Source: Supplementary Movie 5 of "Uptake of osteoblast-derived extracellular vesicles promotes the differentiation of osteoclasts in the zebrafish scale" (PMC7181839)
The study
The authors cut the epidermis area of a scale (a thin bone embedded in the skin, cut about 400 µm long) in adult zebrafish, film the healing, and study how bone-resorbing osteoclasts and bone-forming osteoblasts communicate.

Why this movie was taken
It is live imaging of both cell types together in a fractured scale of a trap:GFP; osterix:mCherry double-transgenic fish, starting 1 day post-fracture. Green is GFP-CAAX driven by the osteoclast enhancer trap; red is Lifeact-mCherry (an actin label) driven by the osteoblast enhancer osterix. Yellow means green and red overlap in the image. The white arrow marks one trap:GFP+ osteoclast; the bright red cells are osteoblasts. Single merged confocal panel. Scale movies in this paper were taken every 3 or 5 min; which applies here is not stated. No clock or scale bar is visible in the first and last frames, and whether each image is a single plane or a projection is not stated.

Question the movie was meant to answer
How does the marked osteoclast behave over time in relation to the osteoblasts around it, and does its position, shape or appearance change?

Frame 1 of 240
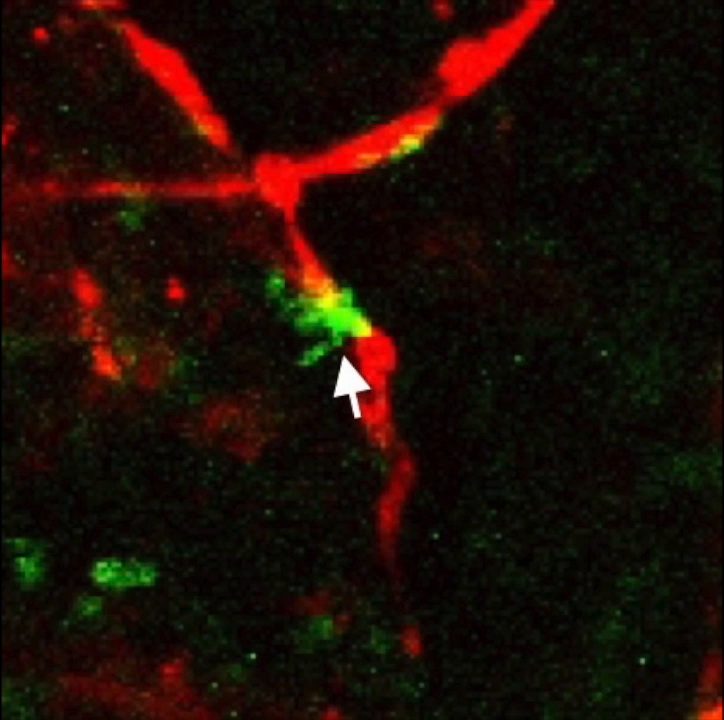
A zebrafish scale is a thin plate of dermal bone that osteoblasts build and osteoclasts resorb, and after a fracture both must work together: in bone generally, osteoclasts clear damaged matrix and osteoblasts refill it, signalling to each other through secreted factors, direct contact and vesicles. This movie asks whether one osteoclast's behaviour depends on its osteoblast neighbours one day after the cut.

The osteoblasts carrying osterix-driven Lifeact-mCherry are elongated and joined end to end in narrow strands that meet at a thick junction, probably because they line the grooves (radii) of the scale. The marked trap:GFP osteoclast sits on one strand, between the junction and a bulky osteoblast. Its membrane-targeted GFP outlines a compact body against the strand and several finger-like processes reaching off to one side, a polarised shape suggesting it is anchored to the osteoblasts while probing nearby matrix. The two labels overlap at both ends of its contact with the strand, which fits close apposition, but cells stacked in depth, or osteoblast material already taken up, could look the same.

Another trap:GFP signal lies flattened along a neighbouring strand, while rounder, dimmer positive cells sit away from the strands, so strand contact is not universal. A single frame cannot show whether the osteoclast is migrating or resorbing.

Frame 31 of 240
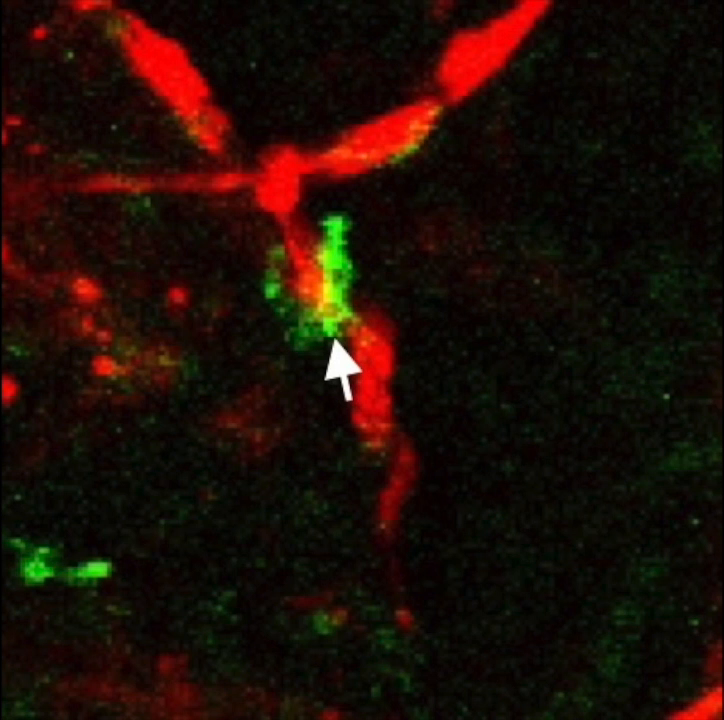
The marked osteoclast is repolarising while keeping its hold on the osteoblast strand. It first withdraws the finger-like process on its original side and gathers its body on the opposite flank, then pushes out a thick protrusion toward the strand junction, which grows steadily over the second half of the interval. A smaller lobe remains on the first side, so the cell now straddles the strand.

Such a switch probably reflects Rac/Arp2/3-driven actin assembly at the new front and actomyosin contraction at the old one, though the osteoclast's own actin is unlabelled. Label overlap at the bulky osteoblast has mostly gone, while overlap on the strand nearer the junction persists, suggesting the osteoclast trades one contact for another. The osteoblasts hold their positions and look slightly broader, which a focus change could also explain.

The earlier polarity was therefore transient. Away from the strands, an unmarked trap:GFP cell reaches toward a second one with a thin arm and creeps after it until the two nearly touch, so motility does not require strand contact and these cells may be seeking each other out. Resorption remains untested.

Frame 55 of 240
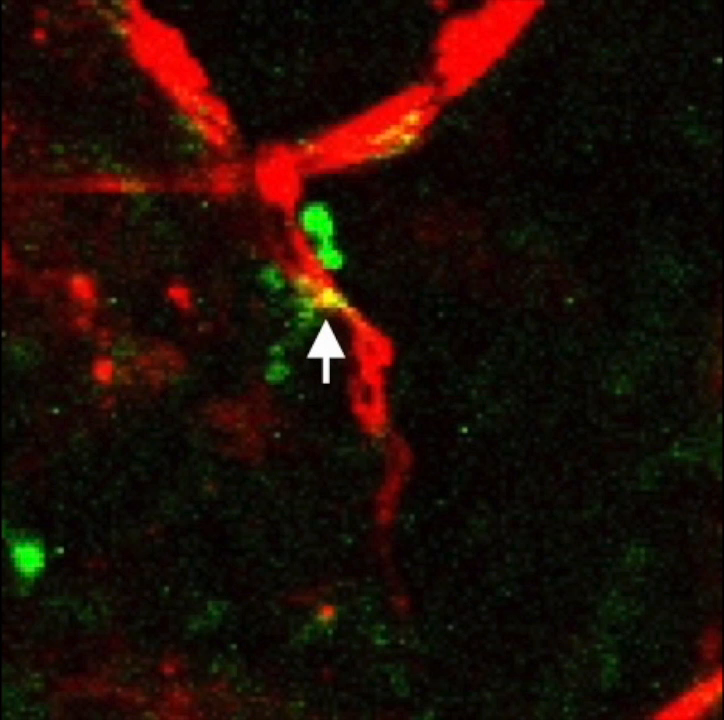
The marked osteoclast is splitting its mass into lobes while keeping its hold on the strand. The protrusion beside the junction stops lengthening and thins, then rounds into two bright beads that appear separate from the contact site by the end. A similar gap opened early in the interval and closed again, so a membrane neck too thin or out of focus to see is likelier than completed fission. On the other flank, a faint, beaded extension reaches away from the strand.

Cortical contraction pulling membrane into swellings could produce this shape; fragmentation or early death could look similar. Osteoclasts in mice can divide into smaller, motile daughters [PMC7938889], but that is not established here. Label overlap narrows to a small patch where the osteoclast crosses the strand, probably its persistent anchor. The bulky osteoblast slims and shows Lifeact-poor hollows, possibly vacuoles or a nucleus, or a focus shift.

The two distant trap:GFP cells come together into one compact, brighter ball: the travelling cell's GFP disappears from its own position as the other gains about as much, so the total is roughly kept. That is what osteoclast fusion would look like, although one cell climbing tightly onto the other would give the same picture.

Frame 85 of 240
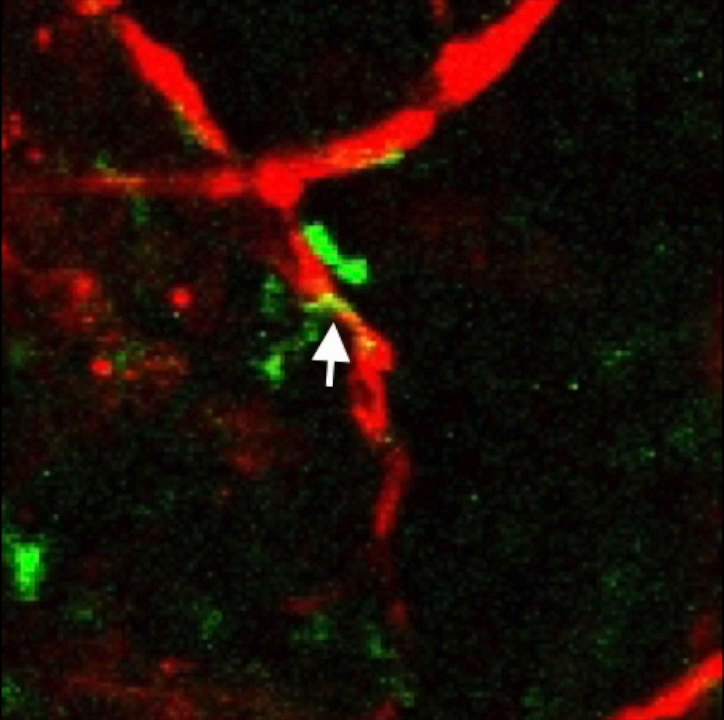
The marked osteoclast is still remodelling rather than falling apart. The two beads beside the junction first merge into one compact body, which turns irregular, then stretches along the strand and finally kicks a rounded tip outward, away from the osteoblasts. This active reshaping weakens the earlier suggestion of early death, and the merging means the beads themselves were not fission products. Cortical contraction followed by renewed actin-driven protrusion would explain the sequence.

The lobe still shows no clear GFP bridge to the contact site, so it may be joined by a thin or out-of-plane neck, or it may be a separate trap:GFP cell or fragment able to move on its own. On the opposite flank, the faint extension persists and its far end brightens into a knob, probably as membrane gathers there or comes into focus.

Label overlap stays at the crossing point and reaches weakly toward the bulky osteoblast, supporting a lasting anchor. The osteoblasts largely hold position, while the distant trap:GFP ball lengthens again, so its rounding was reversible.

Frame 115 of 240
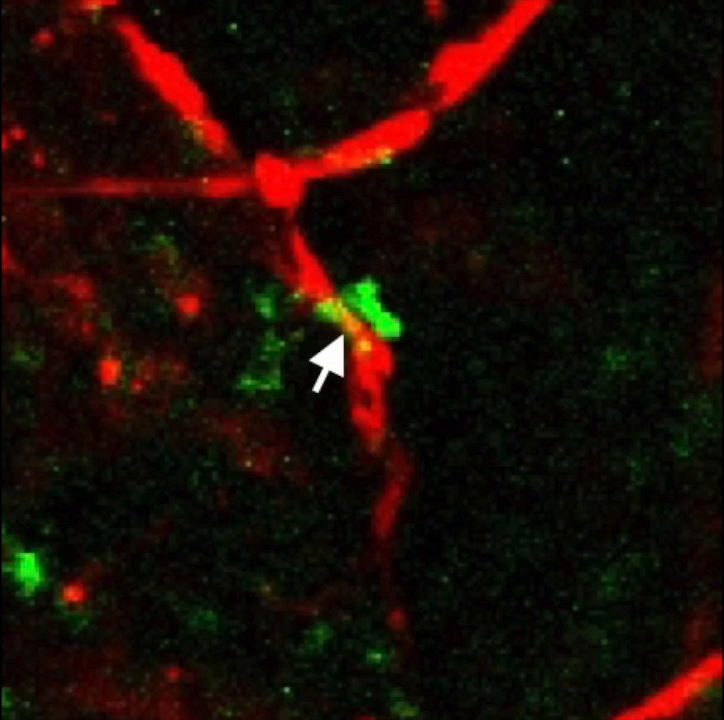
The osteoclast's bright lobe is travelling along the osteoblast strand, and its mass now lies beside the anchor and the bulky osteoblast. It first pinches at its middle, then rejoins into a smooth rod and slides away from the junction, drawing up into a broader, irregular body against the contact site. Stretching, sliding and shortening resemble crawling, probably by actin-driven protrusion and rear contraction, though contraction of a hidden neck could also reel the lobe in. The gap to the anchor has almost closed, which favours one connected cell but does not exclude a separate trap:GFP cell moving in.

On the other flank, the knob disperses into a dim, ragged sheet, probably as that extension spreads or leaves focus. Label overlap persists at the crossing and beside the bulky osteoblast, consistent with lasting contact.

Meanwhile, a round Lifeact-mCherry body arrives at the distant trap:GFP cell and slips along its flank by more than two of its own widths before settling beside it. It may be an osteoblast fragment or vesicle being carried or drifting, or a small cell moving by itself; no uptake is visible.

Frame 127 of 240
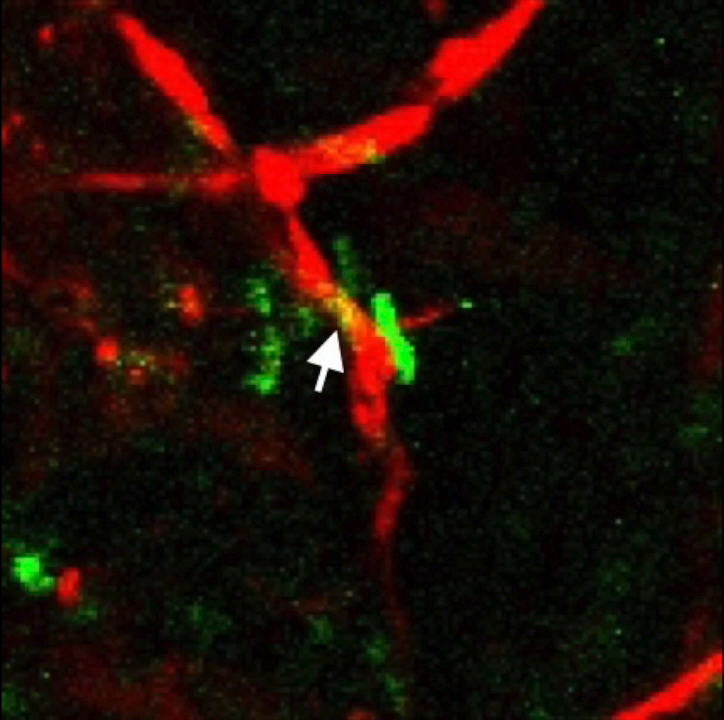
The osteoclast's bright lobe is crawling past the anchor and flattening onto the flank of the bulky osteoblast. Over two real time steps it advances away from the junction and stretches into a smooth rod. A dim GFP finger remains behind, pointing back toward the junction, probably a trailing retraction tail. Moving beyond the anchor argues against a hidden neck simply reeling the lobe in, and keeps open the possibility of a separate trap:GFP cell.

Label overlap shrinks to the crossing and fades near the bulky osteoblast, so lying alongside an osteoblast need not produce overlap. On the opposite flank, the ragged sheet gathers into a beaded column, briefly joined to the crossing by a thin strand, favouring an extension of the marked cell.

A thin Lifeact-mCherry streak tipped with GFP projects outward beside the lobe at the last time point only. It may be an osteoblast protrusion or a pulled tether, but a fainter line on the far side of the strand at almost the same level suggests it could instead be material swept past during the scan. The distant trap:GFP cell extends a small lobe toward its Lifeact-mCherry neighbour, without visible uptake.

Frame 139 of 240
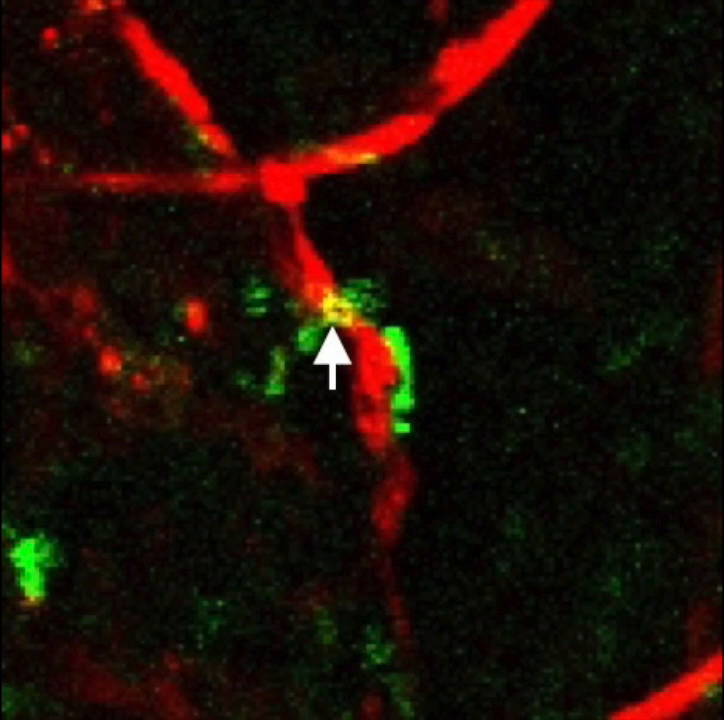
The marked osteoclast is concentrating around its crossing point on the strand while the bright lobe crawls on down the bulky osteoblast's flank. Label overlap at the crossing brightens and widens, and the trailing finger shortens into a dim patch beside it. On the opposite flank, the beaded column fades as GFP gathers next to the strand. Membrane drawn back toward an adhesive contact would explain this; uptake of osteoblast material, or the two cells stacking in depth, would also raise overlap.

The lobe first kicks out a foot-like tip, then straightens as a small piece appears to pinch off its leading end. A dark gap still parts it from the crossing, so a separate cell or fragment gains support, though a thin bridge remains possible.

The GFP-tipped Lifeact streak is gone at the next time point, so it was short-lived or only passing. The distant trap:GFP cell now meets its Lifeact-mCherry neighbour, which shrinks to a speck at the cell's edge. Engulfment is possible, but so are fragmentation and drift out of focus. The interval holds only two real time steps, so the order of these changes is coarse.

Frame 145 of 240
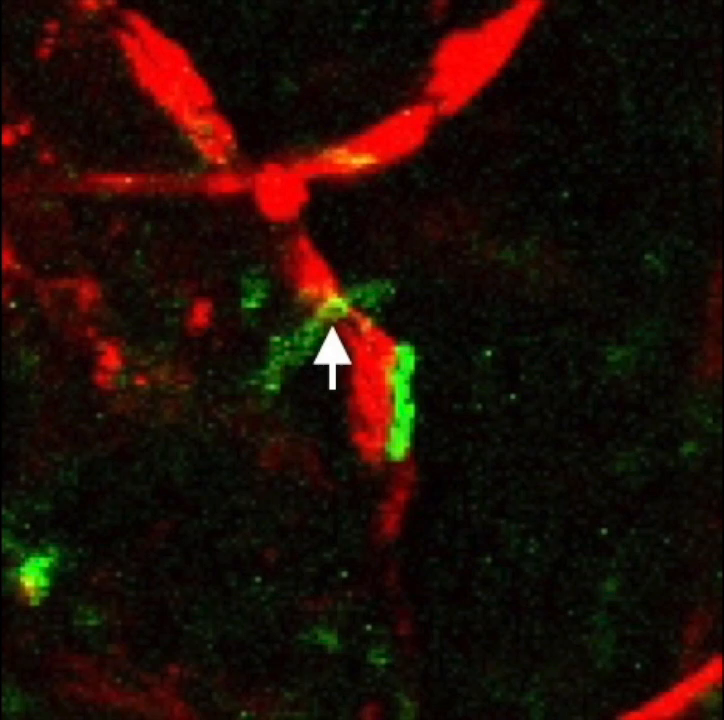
The marked osteoclast now spans the strand as one dim, continuous arm, running from the opposite flank through the crossing to a short finger on the lobe's side. This supports the earlier beads and patches belonging to one cell. Label overlap at the crossing shrinks and dims, so its recent brightening was transient and did not mark steady accumulation of osteoblast material; membrane spreading back along the arm, or a small depth shift, would explain both changes.

The bright lobe has slid further down the bulky osteoblast's flank as a smooth rod, and the piece that seemed to pinch off is no longer separate, so that break was probably not lasting fission. Its wider gap from the crossing favours a separate trap:GFP cell or fragment using the osteoblast as a track.

Osteoblasts broaden together across several strands, which suggests a focus shift more than coordinated spreading. The distant trap:GFP cell contracts again, and the Lifeact-mCherry speck at its edge is now a larger overlapping patch, partly within the cell's GFP outline. That favours engulfment over simple loss of the body, though the same focus shift could have enlarged it. All this happens in a single time step, so the order is unresolved.

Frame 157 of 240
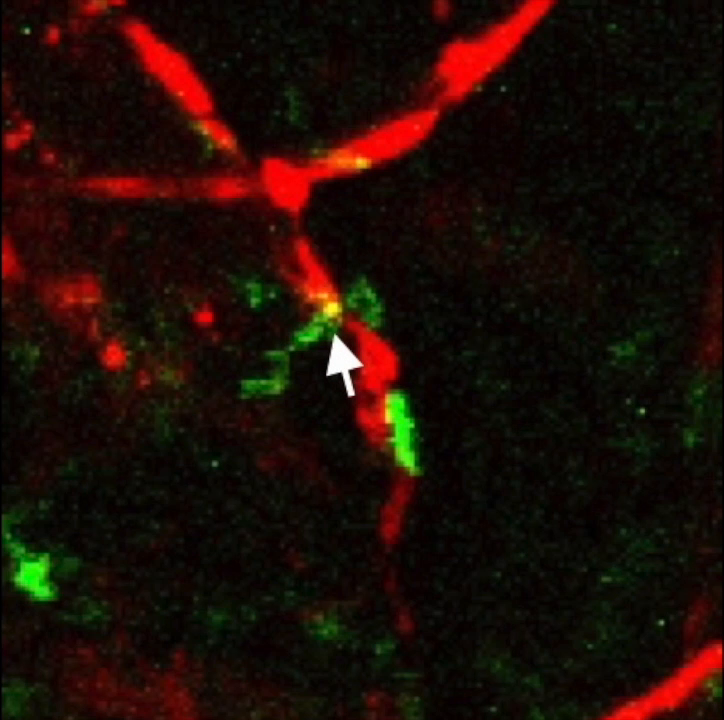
The marked osteoclast keeps its hold at the crossing while redrawing its arms on both sides. The broad arm on the opposite flank resolves into a thin, kinked process with a hooked end, and the short finger on the lobe's side breaks into patches, then curls into a loop. Local protrusion and retraction around a fixed adhesion would produce this. Label overlap tightens into a brighter spot where two osteoblasts meet end to end, so the anchor probably sits at their joint. Because overlap keeps rising and falling here, it is weak evidence for uptake.

The bright lobe slides to the far end of the bulky osteoblast and shortens as its rear advances, consistent with crawling and widening its separation from the crossing.

Osteoblasts slim together across strands, supporting the earlier suspicion that their broadening was a focus effect. In the distant trap:GFP cell the Lifeact label first sits as a small, fading patch within the GFP, then is gone at the next step as the cell spreads irregularly. A body that meets the cell, ends up within its outline and fades could have been engulfed and broken down, but slipping out of the imaged depth would look the same.

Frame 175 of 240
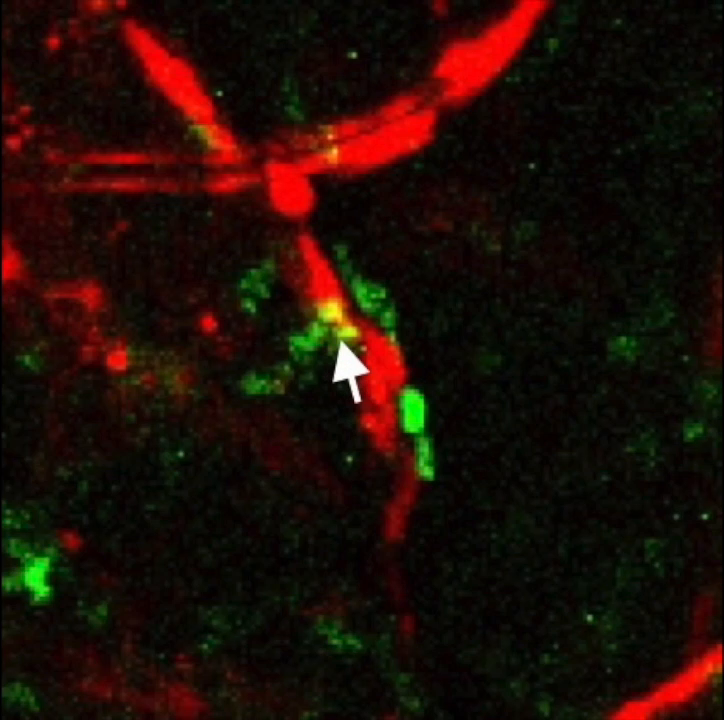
The marked osteoclast keeps its anchor at the osteoblast joint while spreading along both flanks of the strand. On the lobe's side, its looped finger opens into a ragged sheet along the bulky osteoblast, briefly breaks into patches, then re-forms. The opposite arm persists but loses its sharp hook, and a GFP patch near it enlarges. Label overlap at the joint dims, brightens into a block, then becomes two spots reaching toward the bulky osteoblast. This fits a contact that is continually remodelled rather than steady uptake.

The bright lobe slows at the far end of the bulky osteoblast. It draws up into a compact block, puts out a foot, then stretches into a bright body and a thinner leading piece. Contraction followed by renewed protrusion is likely; fission is possible, but an earlier apparent break did not last.

The doubled osteoblasts at the junction probably reflect sample movement during scanning, not division. Images repeat in runs, so apparent pauses here and earlier need not be cellular pauses.

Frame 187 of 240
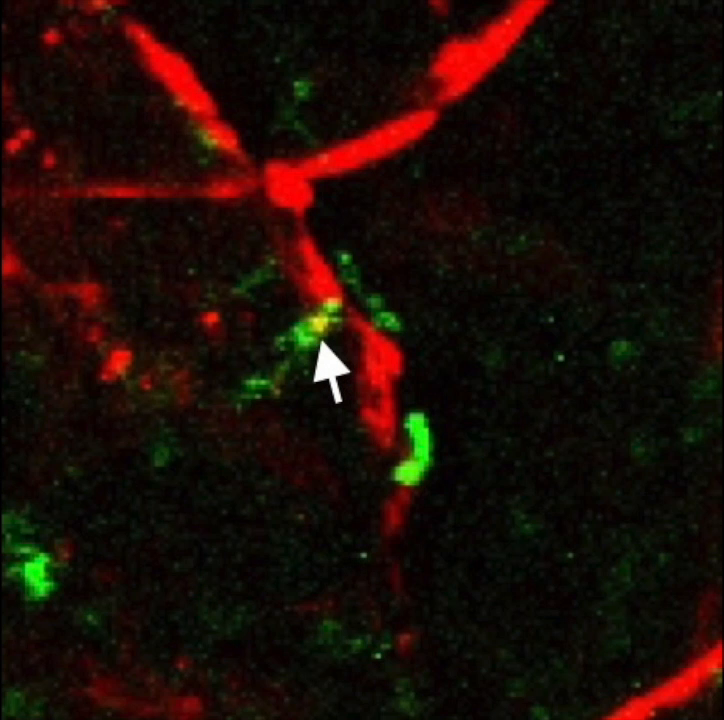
The marked osteoclast is shifting its weight off the osteoblast joint, and some Lifeact-mCherry signal appears to go with it. The two overlap spots first merge into one dimmer patch at the joint. A smaller, sharper Lifeact spot then buds out just beyond the end of the osteoblast nearer the junction, inside the osteoclast's GFP on the opposite flank, where no spot lay before; a thin Lifeact link still ties it to that osteoblast's end. Overlap displaced from the osteoblasts is better evidence for uptake of osteoblast material, such as vesicles or a nibbled fragment, than earlier overlap at the contact. A fine osteoblast process beneath the cell could look the same, so the spot must come free and travel with the osteoclast to be convincing.

Along the bulky osteoblast, the ragged sheet thins into beads, probably retracting. The bright lobe's two pieces rejoin and its front swells, hooking round that osteoblast's far tip toward the next process, so it had stretched without dividing.

The doubled osteoblasts become single again in one step, supporting sample movement. The distant trap:GFP cell barely changes.

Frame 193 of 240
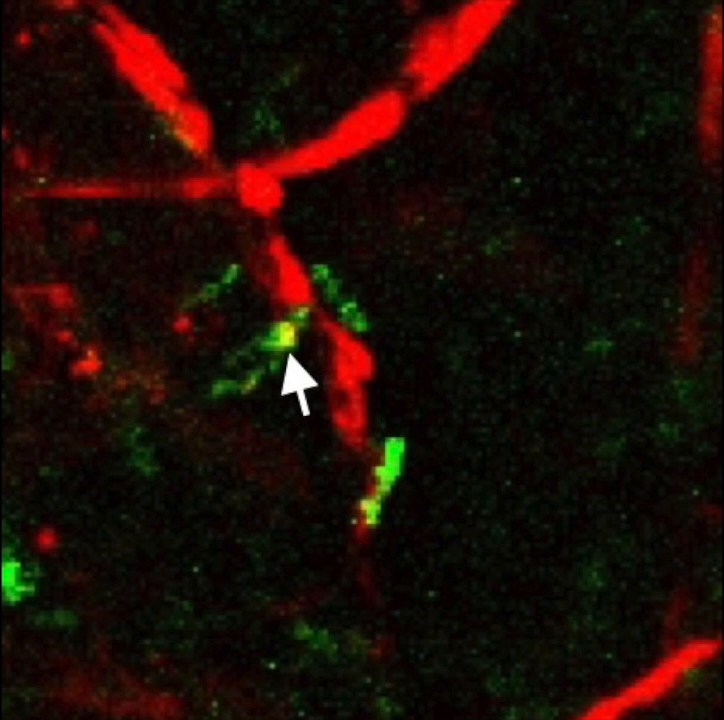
The marked osteoclast still holds the Lifeact-mCherry-containing spot, which is now larger, brighter and about half its own width farther from the osteoblast joint, measured against the strand because the whole sample drifts. The Lifeact link that tied it to the osteoblast's end has faded almost away, while a narrow neck of osteoclast GFP still reaches the joint. A spot that comes loose from its osteoblast but stays in the osteoclast is what uptake of a fragment or vesicle would produce, so that reading gains support. It spans only one real step, however, and osteoblasts thicken across several strands, suggesting a depth shift that could also brighten an osteoblast process lying beneath.

Beyond the spot, the osteoclast's arm appears as two slender prongs, while the beads beside the bulky osteoblast line up into a nearly continuous chain, so their earlier thinning was not lasting retraction.

The bright lobe unhooks, straightens and crawls onto the thin osteoblast process beyond, overlapping it at its leading end. It thus keeps following osteoblasts as a track, and overlap there probably reflects close stacking.

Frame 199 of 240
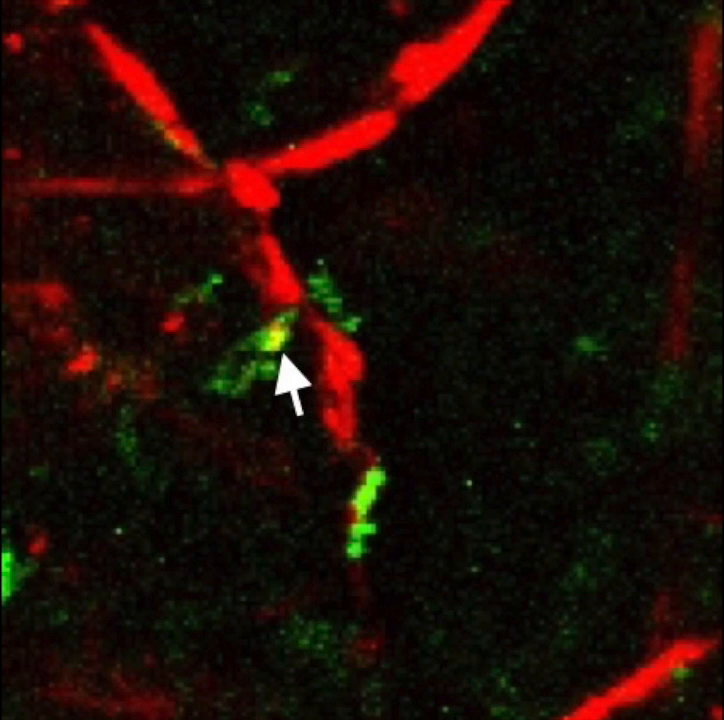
The marked osteoclast keeps the Lifeact-mCherry-containing spot, still joined to the osteoblast joint by the narrow GFP neck. The spot stays bright although osteoblasts slim across several strands, so the suspected depth shift is now a weaker explanation and uptake of an osteoblast fragment or vesicle gains some support. However, it moves no farther into the cell: both spot and joint shift together with the drifting sample. A fixed osteoblast process lying beneath the osteoclast therefore remains possible.

Beyond the spot, the two slender prongs broaden into a fan with a dim centre, probably as membrane spreads between them. The chain beside the bulky osteoblast persists with little change.

The bright lobe advances along the thin osteoblast process and now clears the bulky osteoblast's tip. It narrows into a bent body with a small leading piece, and its front loses the earlier overlap, supporting the view that this overlap was close stacking rather than retained material.

